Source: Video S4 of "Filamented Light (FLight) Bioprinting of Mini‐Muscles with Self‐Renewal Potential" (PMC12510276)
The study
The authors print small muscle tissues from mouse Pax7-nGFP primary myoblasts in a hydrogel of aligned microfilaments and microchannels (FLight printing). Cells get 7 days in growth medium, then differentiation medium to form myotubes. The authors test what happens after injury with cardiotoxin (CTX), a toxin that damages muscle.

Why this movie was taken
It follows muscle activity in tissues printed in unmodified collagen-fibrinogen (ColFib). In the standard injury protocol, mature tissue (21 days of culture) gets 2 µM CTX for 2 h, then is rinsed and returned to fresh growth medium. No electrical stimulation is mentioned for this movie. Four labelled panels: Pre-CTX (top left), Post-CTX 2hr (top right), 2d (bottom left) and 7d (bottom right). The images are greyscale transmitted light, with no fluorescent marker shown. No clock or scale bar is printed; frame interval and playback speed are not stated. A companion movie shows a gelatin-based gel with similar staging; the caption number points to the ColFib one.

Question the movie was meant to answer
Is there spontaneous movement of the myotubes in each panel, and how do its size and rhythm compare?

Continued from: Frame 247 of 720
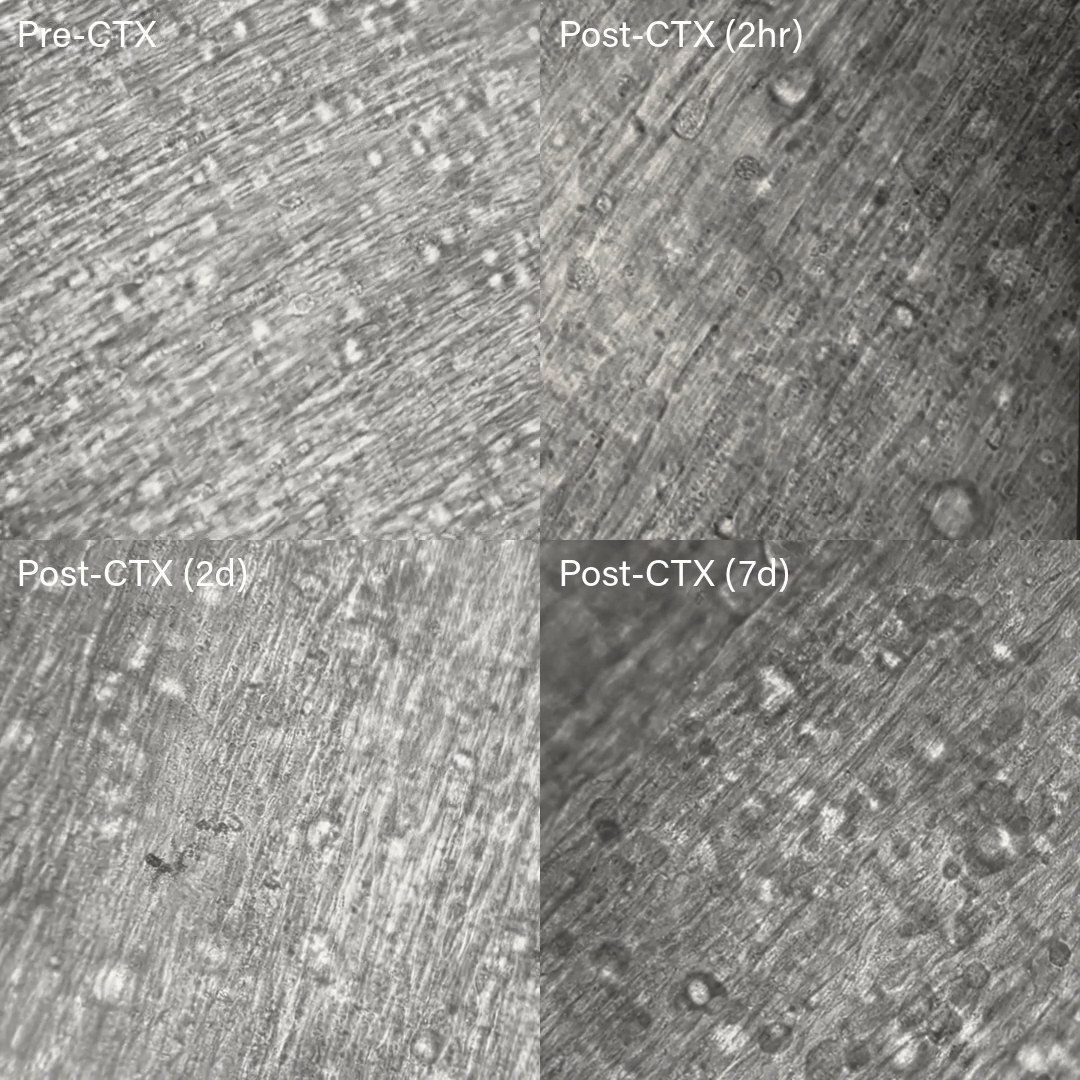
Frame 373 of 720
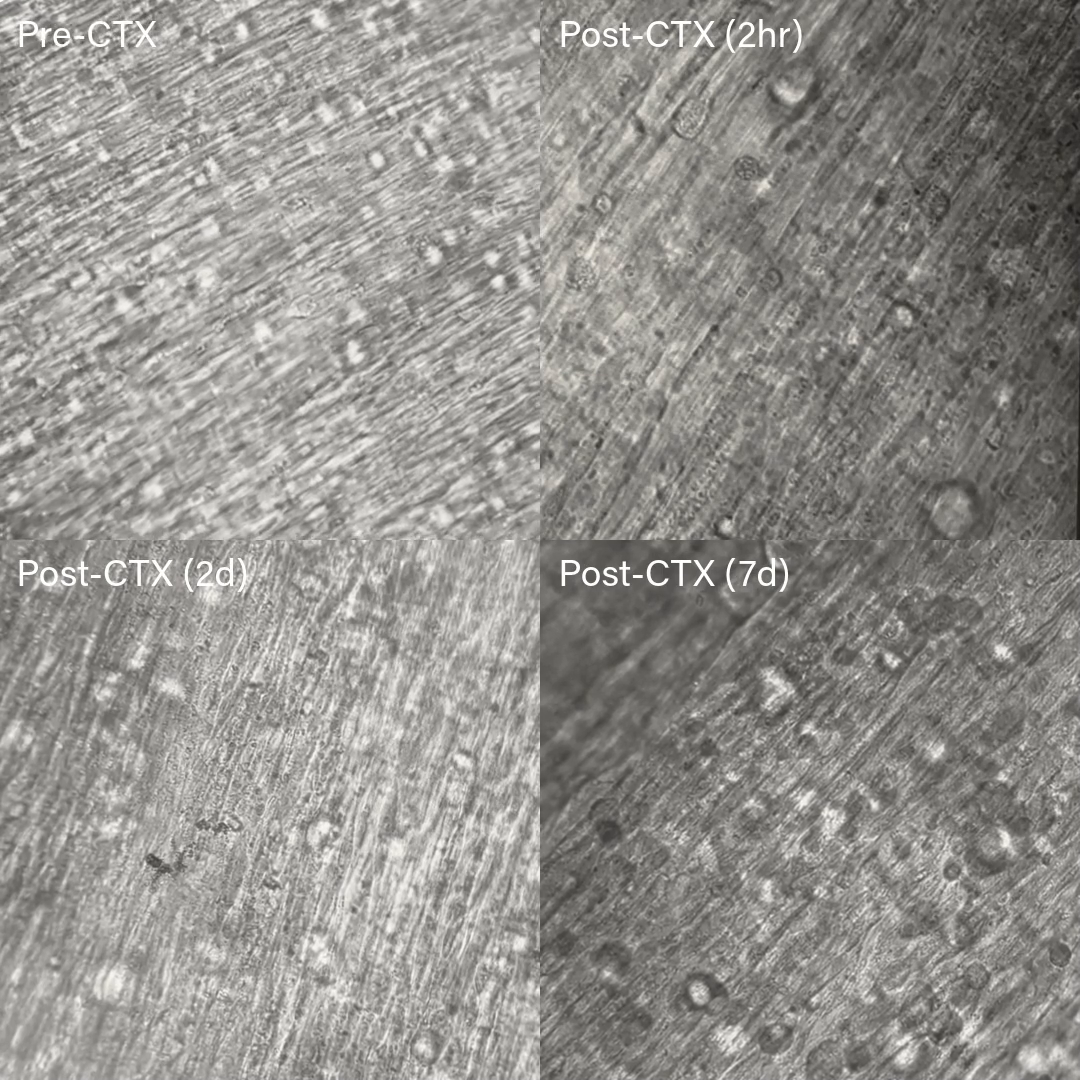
The uninjured myotubes keep contracting and relaxing together, and the last cycle shows the shape of one twitch clearly. Rounded cells and strands start from rest at about frame 363, smear along the fibre axis, reach most of a cell diameter within about four frames, hold briefly, then need some ten frames to slide back. That asymmetry fits rapid sarcomere shortening, then slower relaxation as SERCA clears calcium and the stretched matrix recoils. Displacement is larger at one end of the field than the other, as it is in earlier twitches, so the tissue in view shortens by about half a percent; a simple stage shift would not do that.

About eleven twitches occur in this interval, some followed by the next before relaxation is complete; the unknown frame interval prevents a rate. Strands remain continuous, so this activity causes no visible damage.

At 2 days after CTX, the strand movement recurs five times, about 25 frames apart. At 7 days, four small pulls follow at intervals of about 30 to 36 frames, each rising quickly and fading more slowly. Both are at most about a fifth as large as the uninjured twitch. Only the 2-hour tissue is still.

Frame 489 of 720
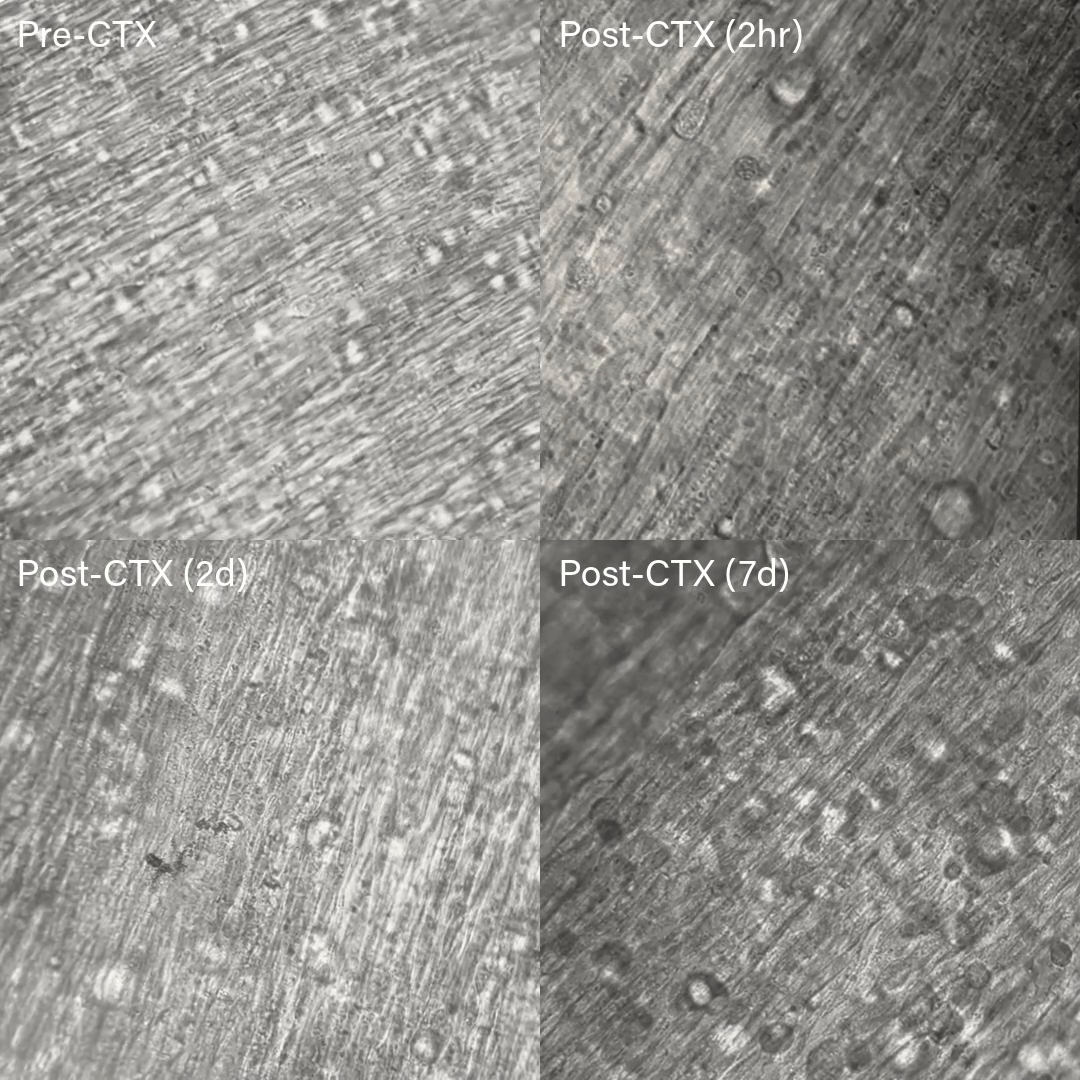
The uninjured tissue pauses from about frame 379 to 407, then resumes twitching roughly every ten frames. In the latest cycle rounded cells and strands cover more than half their displacement within two frames, travel most of a cell diameter along the fibre axis, then return more slowly and are still a little short of rest at frame 489. Rapid activation with slower calcium clearance and matrix recoil fits this repeatable asymmetry.

Cells at one end of the field again move further than those at the other, close to 0.7 percent shortening, so at least some contracting myotubes probably lie in or through this view. The resting position in the pause is not quite that of the first silence; a slow sideways drift accounts for part of it. No strand has torn.

At 2 days after CTX, the strands move five more times at their steady interval, and at 7 days the active flank gives three more small pulls, about 35 frames apart. Neither shows the long pause seen before injury. The 2-hour tissue remains motionless.

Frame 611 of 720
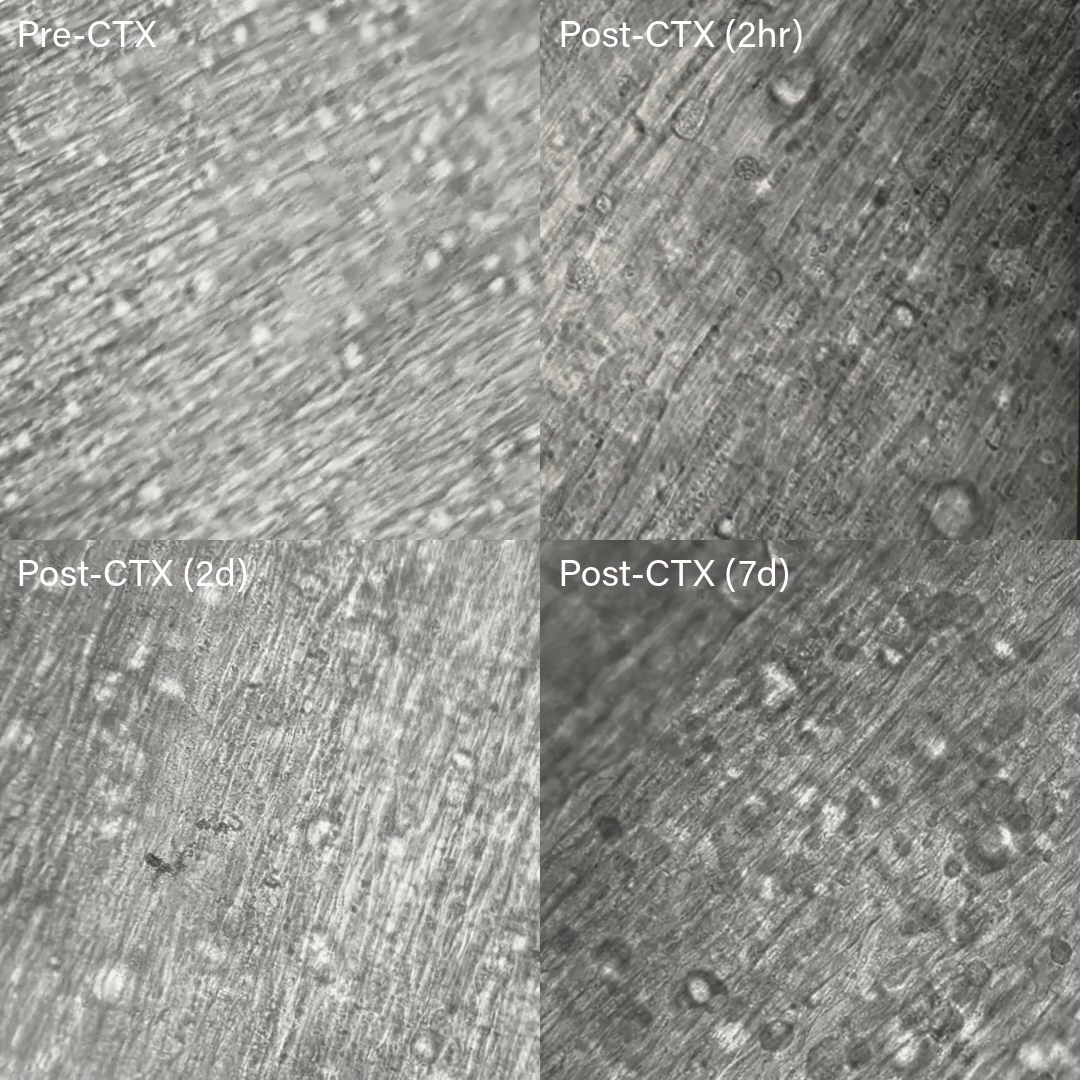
The uninjured myotubes are probably twitching rhythmically: about twelve cycles fill this interval, nearly all about ten frames apart, and another begins at frame 611. In the last full cycle rounded cells shift quickly along the fibre axis, peak at roughly two thirds of a cell diameter, return over about six frames, then start out again in the same direction with almost no rest. Such a short rest suggests the membranes soon reach threshold again after SERCA has cleared calcium, though what sets the pace is unknown.

Strand detail fades unevenly as this last movement starts. Fast motion and patchy video compression explain this better than lost strands. Resting positions stay near those reached around frame 489, so repeated contraction leaves no visible damage.

At 7 days after CTX, three more small pulls occur about 36 frames apart and a fourth is starting, so this slower, weaker rhythm has persisted. The 2-day strands move twice more, then appear fixed from about frame 543 to 601 and restart three beats after the last. Image change almost vanishes meanwhile, so the pause is probably video encoding rather than rest. The 2-hour tissue stays still.

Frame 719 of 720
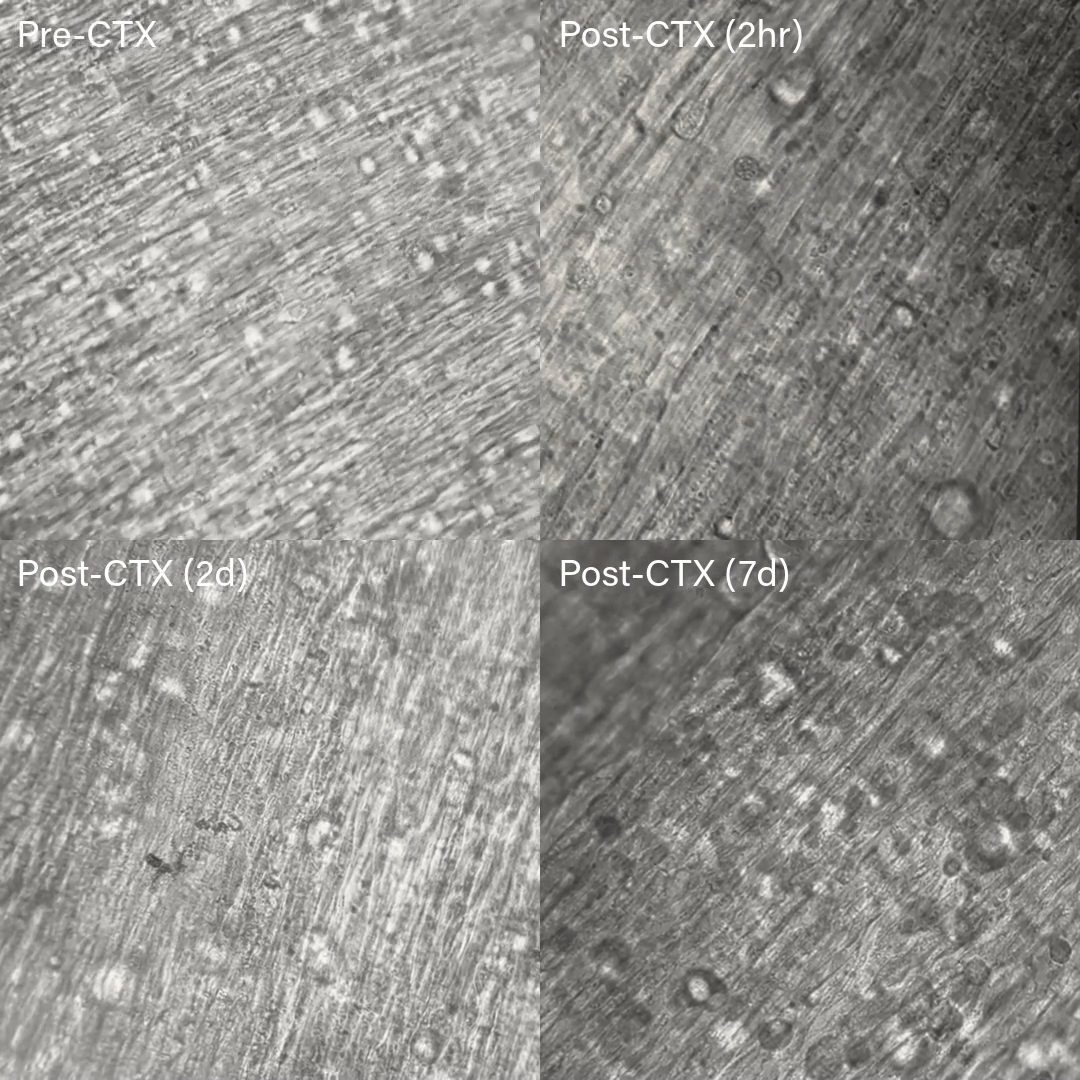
The uninjured myotubes are still twitching as the movie ends, less regularly than before. Several twitches begin before the previous one has relaxed, and around frame 706 two run together and carry the cells as far as any earlier excursion, as would be expected if contractions partly summate. The tissue then returns, holds briefly, and jumps most of a cell diameter along the fibre axis within about two frames; by frame 719 it has started back. Calcium-driven shortening followed by slower reuptake and matrix recoil fits this order. The field again shortens by about half a percent, and strands stay continuous.

At 7 days after CTX, three more pulls spread along the same flank, each much smaller than the uninjured twitch, so weak spontaneous contraction is probably present to the end. A slow drift, mostly along the strands, is superimposed on it. At 2 days the strand movement also continues, with another stretch apparently held still by the video encoding. At 2 hours nothing moves.

The evidence therefore favours twitching being lost soon after the toxin and seen weakly at 2 and 7 days. The weak twitches could come from myotubes that survived or from new ones; transmitted light cannot tell.

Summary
The uninjured mini-muscle twitches spontaneously for most of the movie. Two hours after CTX nothing twitches, but the tissues at 2 and 7 days show small, local, repeated movements along their strands that are probably weak twitches. In cultured myotubes generally, membrane depolarisation releases stored calcium, sarcomeres shorten, and SERCA-driven calcium clearance with elastic recoil restores length. The fast outward movement and slower return before injury fit that sequence.

Before injury there are two twitches by about frame 20, a rest, four more to about 85, silence to about 140, then activity to about 375, a pause to about 408, and activity to the end at roughly one cycle every ten frames. Each twitch shortens the tissue in view by about half a percent. Strands remain continuous.

Two hours after CTX, swollen cells and granular tissue suggest damage. Dark clumps lie among the strands at 2 days, and aligned strands mixed with round cells fill the tissue at 7 days. These are separate recordings, so regeneration itself is not watched, and strand alignment could partly reflect gel.

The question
Largely answered. Before CTX, spontaneous movement is large and shared by the whole field: about two thirds of a rounded cell's diameter, typically ten frames apart, interrupted by long pauses. Displacement is always greater at one end of the field, so this is shortening, not stage drift.

At 2 hours, no twitch is found; the tissue only creeps slightly. At 2 days, two groups of strands slide back and forth about every 24 to 26 frames while tissue at the field's edge barely moves. At 7 days, one flank pulls along its strands about every 37 frames, with a fast rise and slower fall, and the opposite flank moves only about a quarter as much. Both reach at most about a fifth of the uninjured excursion, if the panels share a magnification. Rates in real time are unknown, and rhythms compare directly only if all clips play at the same speed. Very weak movement at 2 hours could be hidden by video compression.

The result favours early loss of twitching and weak activity by 2 and 7 days. In rat engineered muscle, CTX abolished contraction, and evoked force was back to about a third of its starting value 7 days later, dependent on dividing progenitors (PMC6996344). Partial recovery here would fit, but single fields do not measure it.

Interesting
1. The uninjured myotubes do not relax fully during rapid trains: cells begin the next twitch well short of the position they reach in the pause near frame 390, and late twitches partly run together. Slow drift explains why the two long pauses do not share one position, but not these changes within trains. Incomplete calcium clearance or viscoelastic lag are guesses. Simultaneous calcium imaging and force recording, with SERCA slowed, would separate them.

2. At 2 days the two groups of strands keep slightly different rhythms, about 26 and 24 frames, and slip in and out of step. They are probably separate pacemaking myotubes with little coupling. They may have survived or resealed, since 2 days leaves little time for new fusion. Membrane-impermeant dye given during CTX, then calcium imaging, would show whether twitching myotubes had been damaged.

3. At 7 days the active flank moves together, in a steady rhythm and without the long pauses seen before injury. Newly formed myotubes or survivors that have recoupled could do this. Embryonic myosin staining of the twitching flank, progenitor depletion before CTX, and electrical stimulation of the quieter flank would distinguish new muscle from survivors and silent muscle from none.

